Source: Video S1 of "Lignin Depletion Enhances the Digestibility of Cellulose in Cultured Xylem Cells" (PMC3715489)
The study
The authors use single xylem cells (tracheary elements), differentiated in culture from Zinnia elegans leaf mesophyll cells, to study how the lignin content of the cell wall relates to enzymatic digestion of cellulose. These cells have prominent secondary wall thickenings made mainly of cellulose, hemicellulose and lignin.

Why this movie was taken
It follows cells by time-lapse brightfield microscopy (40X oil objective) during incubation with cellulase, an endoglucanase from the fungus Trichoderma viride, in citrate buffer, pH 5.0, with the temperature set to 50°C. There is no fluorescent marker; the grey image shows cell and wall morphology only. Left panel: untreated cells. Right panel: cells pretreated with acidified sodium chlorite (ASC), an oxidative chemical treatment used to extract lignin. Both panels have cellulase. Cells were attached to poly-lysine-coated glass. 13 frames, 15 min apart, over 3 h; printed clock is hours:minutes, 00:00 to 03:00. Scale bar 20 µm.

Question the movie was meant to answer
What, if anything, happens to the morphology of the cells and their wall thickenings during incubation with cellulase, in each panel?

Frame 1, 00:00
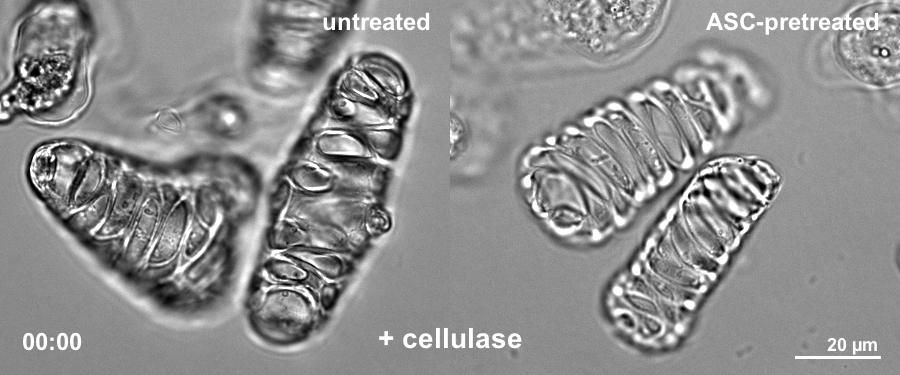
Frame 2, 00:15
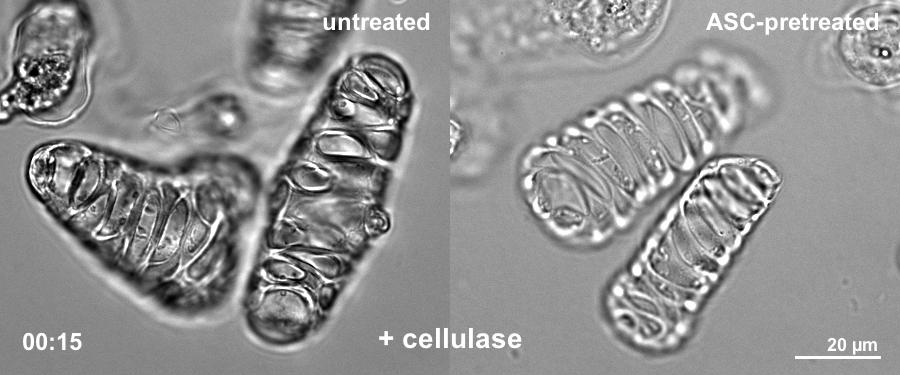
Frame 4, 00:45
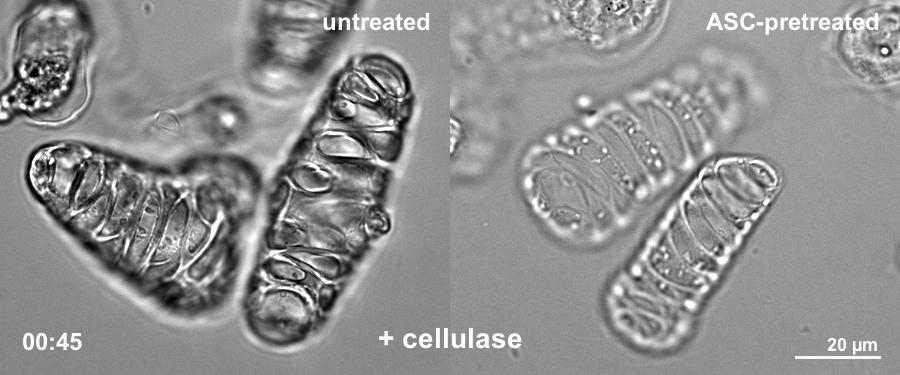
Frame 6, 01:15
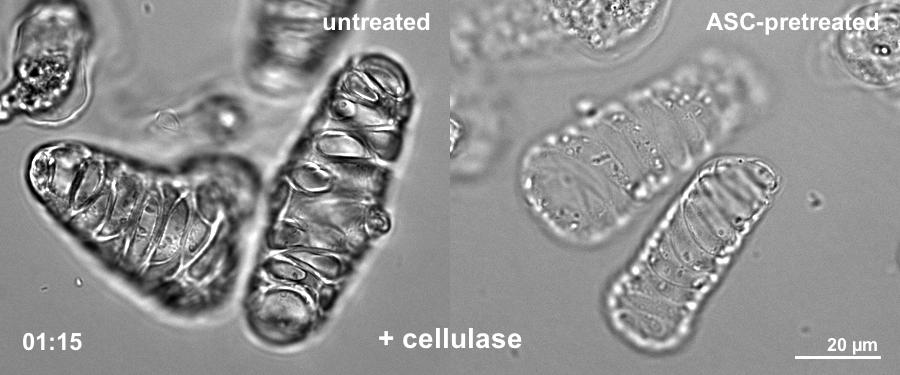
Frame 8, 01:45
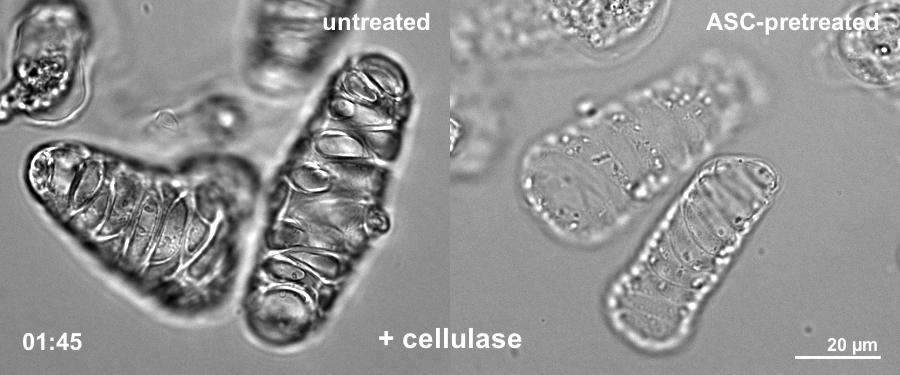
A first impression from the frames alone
The secondary thickenings fade in place while length, width and outline persist. The frames show bands becoming faint traces by about 01:15 in the larger cell and by the end in the smaller cell. Neither cell shrinks, buckles, fragments or loses band register. Secondary wall is normally the stiff part, so one might expect collapse once it is attacked. Inference: a residual network (hemicellulose, leftover lignin, primary wall) or adhesion to the poly-lysine glass holds the shape. With no turgor or suction, little strength is needed. Gross morphology would then be a poor readout of digestion. Fading could also be hydration and index-matching of loosened bands, with less mass lost than it appears.

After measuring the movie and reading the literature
Digested xylem cells fade but keep their size
In three of three filmed bleached xylem cells digested with cellulase, the thick wall bands faded where they lay while cell length changed by about 1% and width by less than 4%; the outline stayed in place but, where measured, also grew fainter.

The first reader said that in both bleached (ASC) xylem cells the wall bands fade in place while the cell keeps its length, width and outline. The pixels support this in both cells, and Video S2 adds a third, with one correction. Why the shape holds was not tested by anyone.

The fading is real. Contrast inside the two ASC cells falls to 0.46-0.47 of its start, fastest in the first hour. Two untreated cells keep 0.86-0.96, and debris in the ASC panel keeps 0.92, so focus or lamp changes do not explain it. The residual includes granules that stay sharp.

The geometry holds. Registering outline zones to the last frame gives length changes within 0.7% and width changes from -1.4% to +3.7%. The largest widths come from the poorest matches. A synthetic stretch was recovered, but that test had no fading, so slight widening remains open. Between 01:30 and 03:00 interior patches move together by about 3 px, like the drift of the untreated cell; earlier matches are looser. The correction: the outline keeps its place but not its strength. Edge contrast falls to 0.44-0.49, as much as the interior. The untreated panel also repeats one image at 00:45 and 01:00.

In Video S2 the polarised band signal falls to near background, while outline size changes by 0.7/1.9% from 01:00 to 06:00, or 1.2/3.4% from the first frame to 03:00 with a poor match. The one ASC cell without enzyme does not fade.

The simplest explanation is that cellulose is digested out of the bands and a thin shell remains. A dead cell in buffer has no turgor or suction to collapse it. That step, and the makeup of the shell, are inference. All filmed cells sit on poly-lysine glass, so adhesion is not excluded; labelled cells in Fig 3 still look elongated at 1 h but are different and partly digested. Index matching may exaggerate the loss, though birefringence and cellulose-probe label also fall. Against a general rule, Fig 5F shows splayed coils in inhibitor-treated cells after 24 h.

The paper displays the finding in Figs 1B and 2B, calls the bands 'practically absent' by 3 h, and already calls brightfield qualitative. It does not mention retained shape in the passages read. I found no paper stating this for single tracheary elements, but the search was limited and the authors' earlier Zinnia paper was unavailable. The result is real and ordinary.

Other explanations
1. Adhesion to glass alone holds the shape. Not excluded: all time-lapse cells are attached to poly-lysine. Weak evidence against: cells labelled after digestion (Fig 3D, 1 h) are still elongated with bands, and 3 h areas in Fig 3F lie within the range of the others. These are different cells, unpaired, and only partly digested at 1 h. About 10-15% as sole cause.

2. Hydration or refractive-index matching with little mass loss. Against as the whole story: birefringence and CBM3 label also fall, only with enzyme. Loss of order could remove birefringence without full mass loss, so brightfield may overstate the loss. About 10% as main cause.

3. Focus drift. Against: fading is smooth in two cells at different focus and same-panel debris keeps 0.92. The refocus step at frames 4/5 is real but small, and there is no focus series. About 3%.

4. ASC cells fade in hot buffer without enzyme. Against: 1 of 1 S2 no-cellulase cell is stable for 6 h, and CBM3 label is stable for 3 h. About 2%.

5. The cell widens slightly as bands are lost. For: 2 of 3 cells show it (B up to +3.7%, S2 up to +3.4%, and S2 still +1.9% from 01:00 to 06:00). Against: A shows -0.5 to -1.4%, the largest values have the poorest matches, and they shrink with later reference frames. Unresolved; contrast change can produce it.

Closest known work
Nearest opened: PMC3715489 (source). Same cells, same fading; persistence is visible in Figs 1B and 2B. What is left as new is only the measurement (length about 1%, width under 4%, in 3 cells) and the note that outline contrast also falls.
PMC6874820 (opened, passages): bright-field time-lapse of cellulase on alkali-pretreated sweet sorghum sections. Same kind of filming; differs in tissue, complete degradation of parenchyma by 5 h and surface collapse after hydrolysis.
PMC11846163 (opened, passages): steam-pretreated spruce; hydrolysis gives no further collapse of cellulose microfibrils. Differs in scale, tissue and pretreatment.
PMC12870866 (opened, passages): 4D spruce hydrolysis datasets correcting for drift and deformation; no shape result in the passages read.
PMC8218511: opened, but the word search returned no passage; not used.
PMC12142349, PMC7154748, PMC7061878: seen in search only.
The authors' earlier Zinnia wall paper (ref 18) was not found and is unchecked.

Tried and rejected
Local-SD segmentation merged the two cells and depended on contrast; dropped for registration. Single-line edge tracking jumped where fringes changed and included drift; not used for size. Apparent enlargement of the S2 cell in overlays was mostly field drift: nearby debris moved about 15 px the same way, and registration left +0.7/+1.9% from 01:00 to 06:00. The idea that outline contrast persists was tested and failed.

